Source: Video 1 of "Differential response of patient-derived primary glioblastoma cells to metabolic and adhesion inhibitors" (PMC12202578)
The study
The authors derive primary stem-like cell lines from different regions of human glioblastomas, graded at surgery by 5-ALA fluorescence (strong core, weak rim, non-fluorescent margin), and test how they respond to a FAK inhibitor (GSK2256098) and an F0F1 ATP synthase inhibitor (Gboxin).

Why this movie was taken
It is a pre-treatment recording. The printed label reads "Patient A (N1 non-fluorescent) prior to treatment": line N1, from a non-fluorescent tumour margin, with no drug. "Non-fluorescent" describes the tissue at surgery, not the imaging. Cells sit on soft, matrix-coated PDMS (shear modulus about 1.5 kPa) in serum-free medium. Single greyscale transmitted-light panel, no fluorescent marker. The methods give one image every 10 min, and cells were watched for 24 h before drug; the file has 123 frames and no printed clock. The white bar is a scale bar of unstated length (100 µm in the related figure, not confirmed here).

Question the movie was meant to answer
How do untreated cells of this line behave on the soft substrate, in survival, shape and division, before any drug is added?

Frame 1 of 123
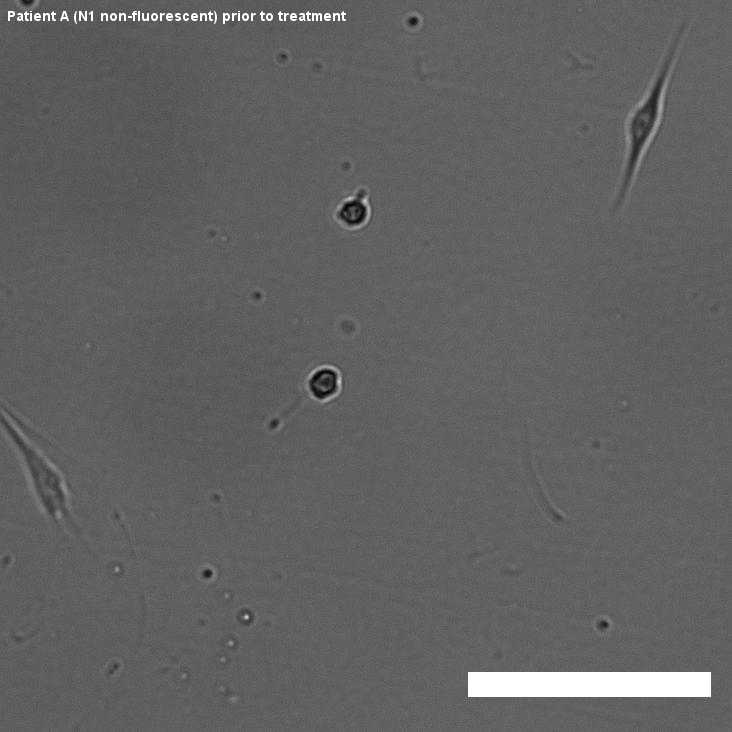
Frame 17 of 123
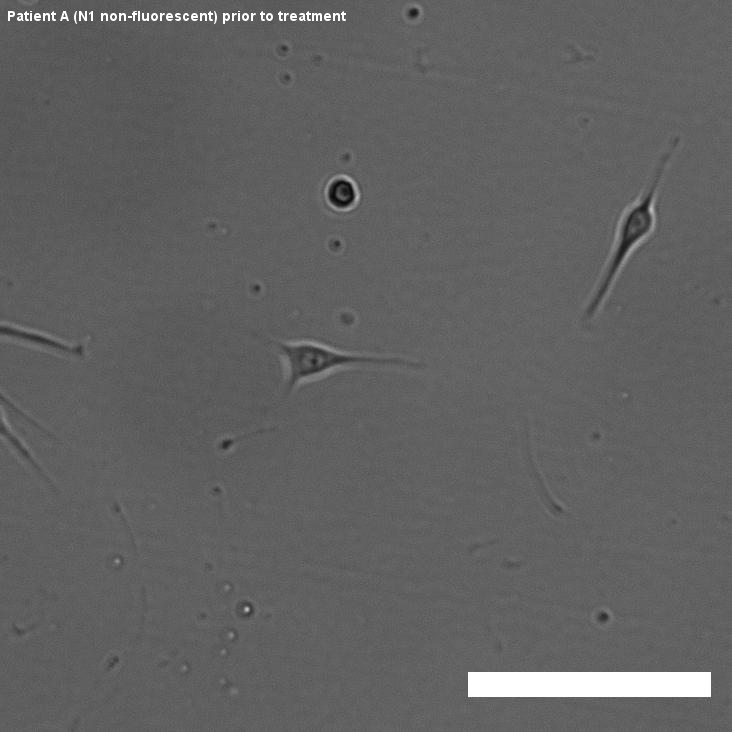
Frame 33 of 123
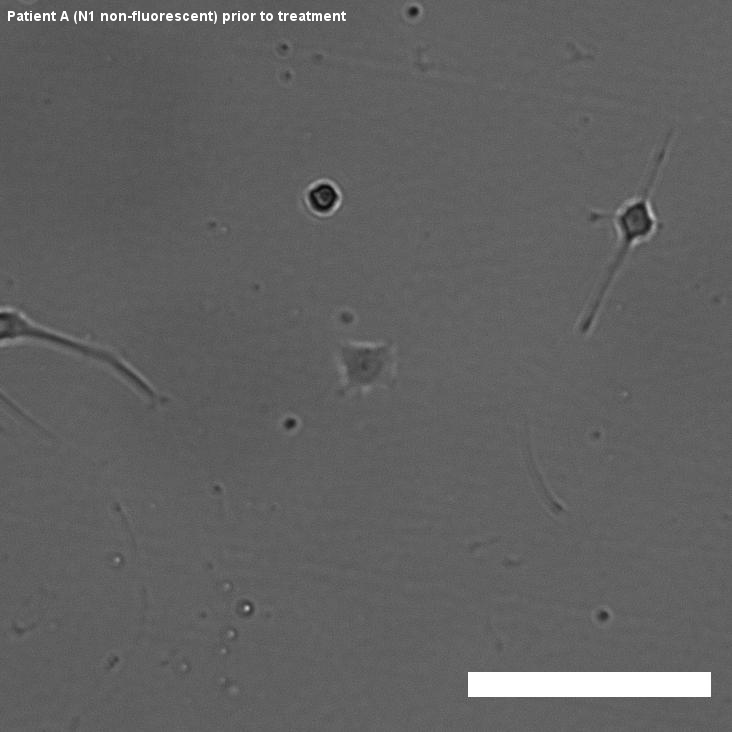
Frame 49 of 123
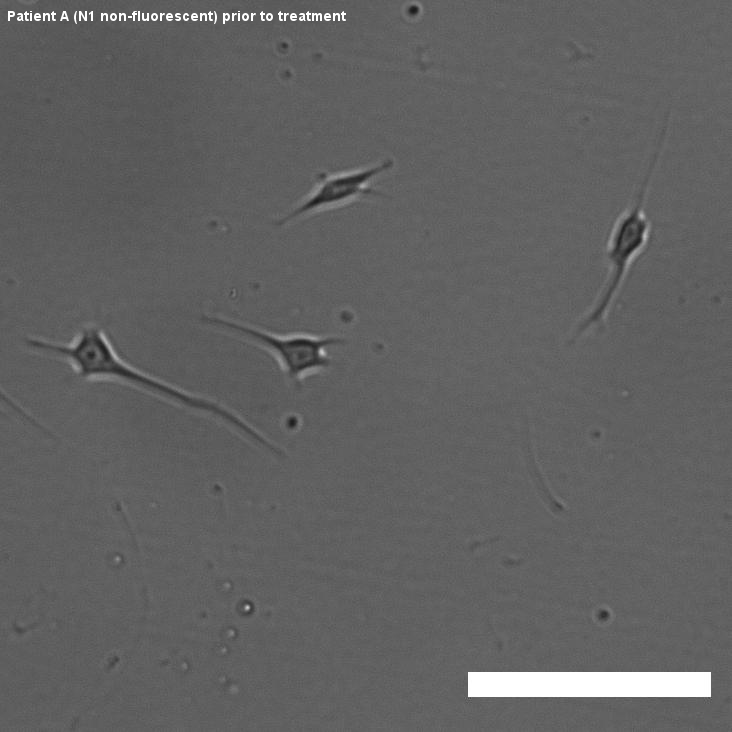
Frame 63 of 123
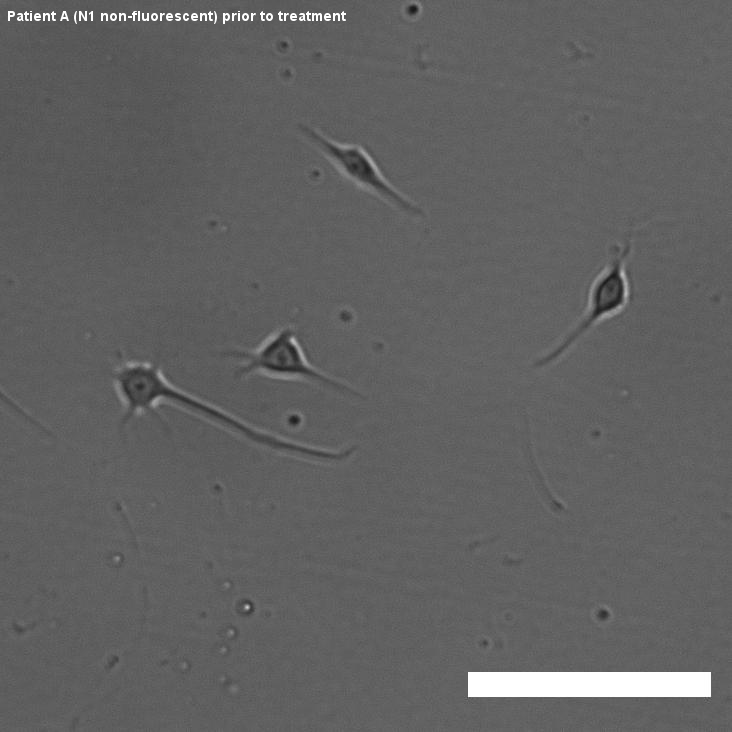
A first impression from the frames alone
The shed swollen-tipped remnant seems to move on its own, reverse direction, then round up into the long-lived 'bead'. Seen: the bulb is joined to the lower cell by a thread in frames 1-4 and lies free once the cell moves off (frame 11). It does not stay put. Between frames 7 and 14 it shifts away from the cell, with its thread pointing outward at frames 7 and 11. By frame 14 the thread lies on the opposite side, and over frames 14-21 the bulb travels back that way and elongates. By frame 25 the fragment is gone, and a compact round bead, absent from this spot before, sits at the end of its path and stays there to frame 123. The return trip covers about a third of the scale bar in under 2 h, comparable to whole-cell movement here. Established: anucleate cytoplasmic fragments of several cell types can crawl, and large motile vesicles shed by cells have been described. Inference: the lower cell shed a small, probably nucleus-free fragment that kept its own protrusion and polarity, reversed, then lost grip and rounded as whole cells do. The notes treated the remnant as passive and the bead as an unrelated object. Alternatives: drift on a residual tether, gel recoil, or a floating speck landing there as the fragment left (specks do come and go in this field).

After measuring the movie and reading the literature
A cell scrap crawls, reverses, perhaps balls up
In one film of untreated brain-tumour cells, a single scrap about 5 µm across moved away from a nearby cell for about 90 minutes, turned round and moved back, and then disappeared just as a long-lasting round bead, probably the same scrap, appeared beside it.

What could not be tested comes first. Nothing in this film is labelled, images are 10 minutes apart, and the fragment already exists at frame 1. Its nucleus, its motor, its parent and the moment it becomes a bead are therefore unproven. This is one event: 1 fragment in 1 of 6 movies.

What is seen is clear. A bulb lies beside a rounded cell with a thread between them. It first moves 23 px towards the cell. It then grows a thread on its far side and runs away along it, 98 px in nine frames on a nearly straight path. It pauses at frames 14-16. The front thread is gone at frame 13, one appears on the opposite side, and the bulb travels 53 px back along it by frame 23. If the bar is 100 µm, as in Fig. 2A, the outward run is about 40 µm in 90 minutes. Four fixed specks have median steps of 0.16 px or less, though one shifts 4.5 px in all; the neighbouring cell moves 1-20 px per frame.

The body follows a leading thread in both directions. A tether does not easily explain this: attached bulbs in Supplementary Video 3 reel in towards their cell. Self-driven movement is the best reading, about 88%.

The bead is less certain, about 85%. At frame 23 there is a thin spindle; at frame 24 the spindle is gone and a round bead sits 36 px on, near the spindle's leading end. Whole cells here also round within one frame, and this is the only isolated bead-like arrival in the movie lasting over two frames. Against it, 36 px is the largest step in the track and darkness rises at that frame; eight unrelated specks also appear briefly. The bead remains in all 100 frames to the end, about 12 px wide against 29 for the one rounded cell measured, roughly 7% of its volume.

The first reader was right on motion and reversal. That the lower cell shed the bulb is not shown, since the early thread may be the bulb's own. None of 5 other movies showed a repeat, but 9 of 15 tracker hits were not inspected. A bulb-and-tail remnant in the same line after Gboxin stayed still.

The paper's text examined and Figs 1-3 do not mention it; supplements were not available. I opened no other paper. From memory, motile microplasts have been reported in glioma. So this is a documented single new case of a known kind, and a reminder that some "debris" may recently have been crawling.

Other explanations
- Residual tether (about 6%): attached bulbs in MOESM3 reel steadily in to their cell with a visible tether. Here the outward run has its thread on the far side, with no cell at that end in the crop, and then reverses. A tether could still explain frames 1-6.
- Gel recoil or stage drift (<1%): fixed specks' median step 0.16 px or less; largest net shift of any speck 4.5 px against 98 px.
- Passive drift in medium (about 2%): fixed surface debris does not share the motion; the front thread swaps sides.
- Microbe or very small whole cell (about 3%): threads look like the glioma cells' own processes, but no DNA stain.
- For the bead only, a speck that landed (about 15%): this is the only isolated bead-like arrival lasting over two frames in the main movie (1 persistent; 8 unrelated arrivals lasting 1-2 frames), and it falls in the very interval in which the fragment vanishes. But floating specks were passing in this field, specks land and stay in MOESM10, darkness rises at frame 24, and slow settling after jitter also fits a landed speck.
- Remnant of a dying cell: compatible, shedding was not filmed.

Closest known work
No paper other than the source PMC12202578 (opened) was opened, and it does not report this. Novelty is therefore not established by reading.
From memory, not opened or verified (leads only): Yount and colleagues, about 2007, J Neuro-Oncology, "independent motile microplast formation" in glioma cells and invasiveness; not found in PMC by title search. If as recalled, it is the same kind of event in the same tumour type, and what is left as new is only the detail of this one case: patient-derived line, soft PDMS, a reversal, probable rounding into a lasting bead. Also from memory: Albrecht-Buehler 1980, fibroblast microplasts.
Search results only, not opened:
- PMC5206284: model of lamellipodial fragments switching between still and moving. Same: fragments polarise. Differs: theory.
- PMC7500557: abstract says the nucleus may be dispensable for polarisation and 1D/2D migration. Differs: artificial, whole cytoplasts.
- PMC12376581: circulating tumour cells shed nucleus-free fragments. Differs: shear-made; crawling not mentioned in the part seen.
- PMC4552846: cut Dictyostelium fragments bleb. Differs: cut by needle.

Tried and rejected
- Stage drift as cause: rejected by registration and fixed specks.
- First bead-arrival detector missed the known frame-24 event; discarded, corrected and re-run with that event as control.
- First cross-movie tracker gave no output; a lighter version recovered the main fragment.
- Possible repeats: 6 of 6 inspected hits were attached tips or cell parts; 9 hits not inspected.
- Dark blob beside cells in main frames 105-108: too close to cells to call free.
- Conserved darkness as proof that fragment and bead are one object: not supported, darkness rises.
- Shedding: not testable, the fragment exists at frame 1.

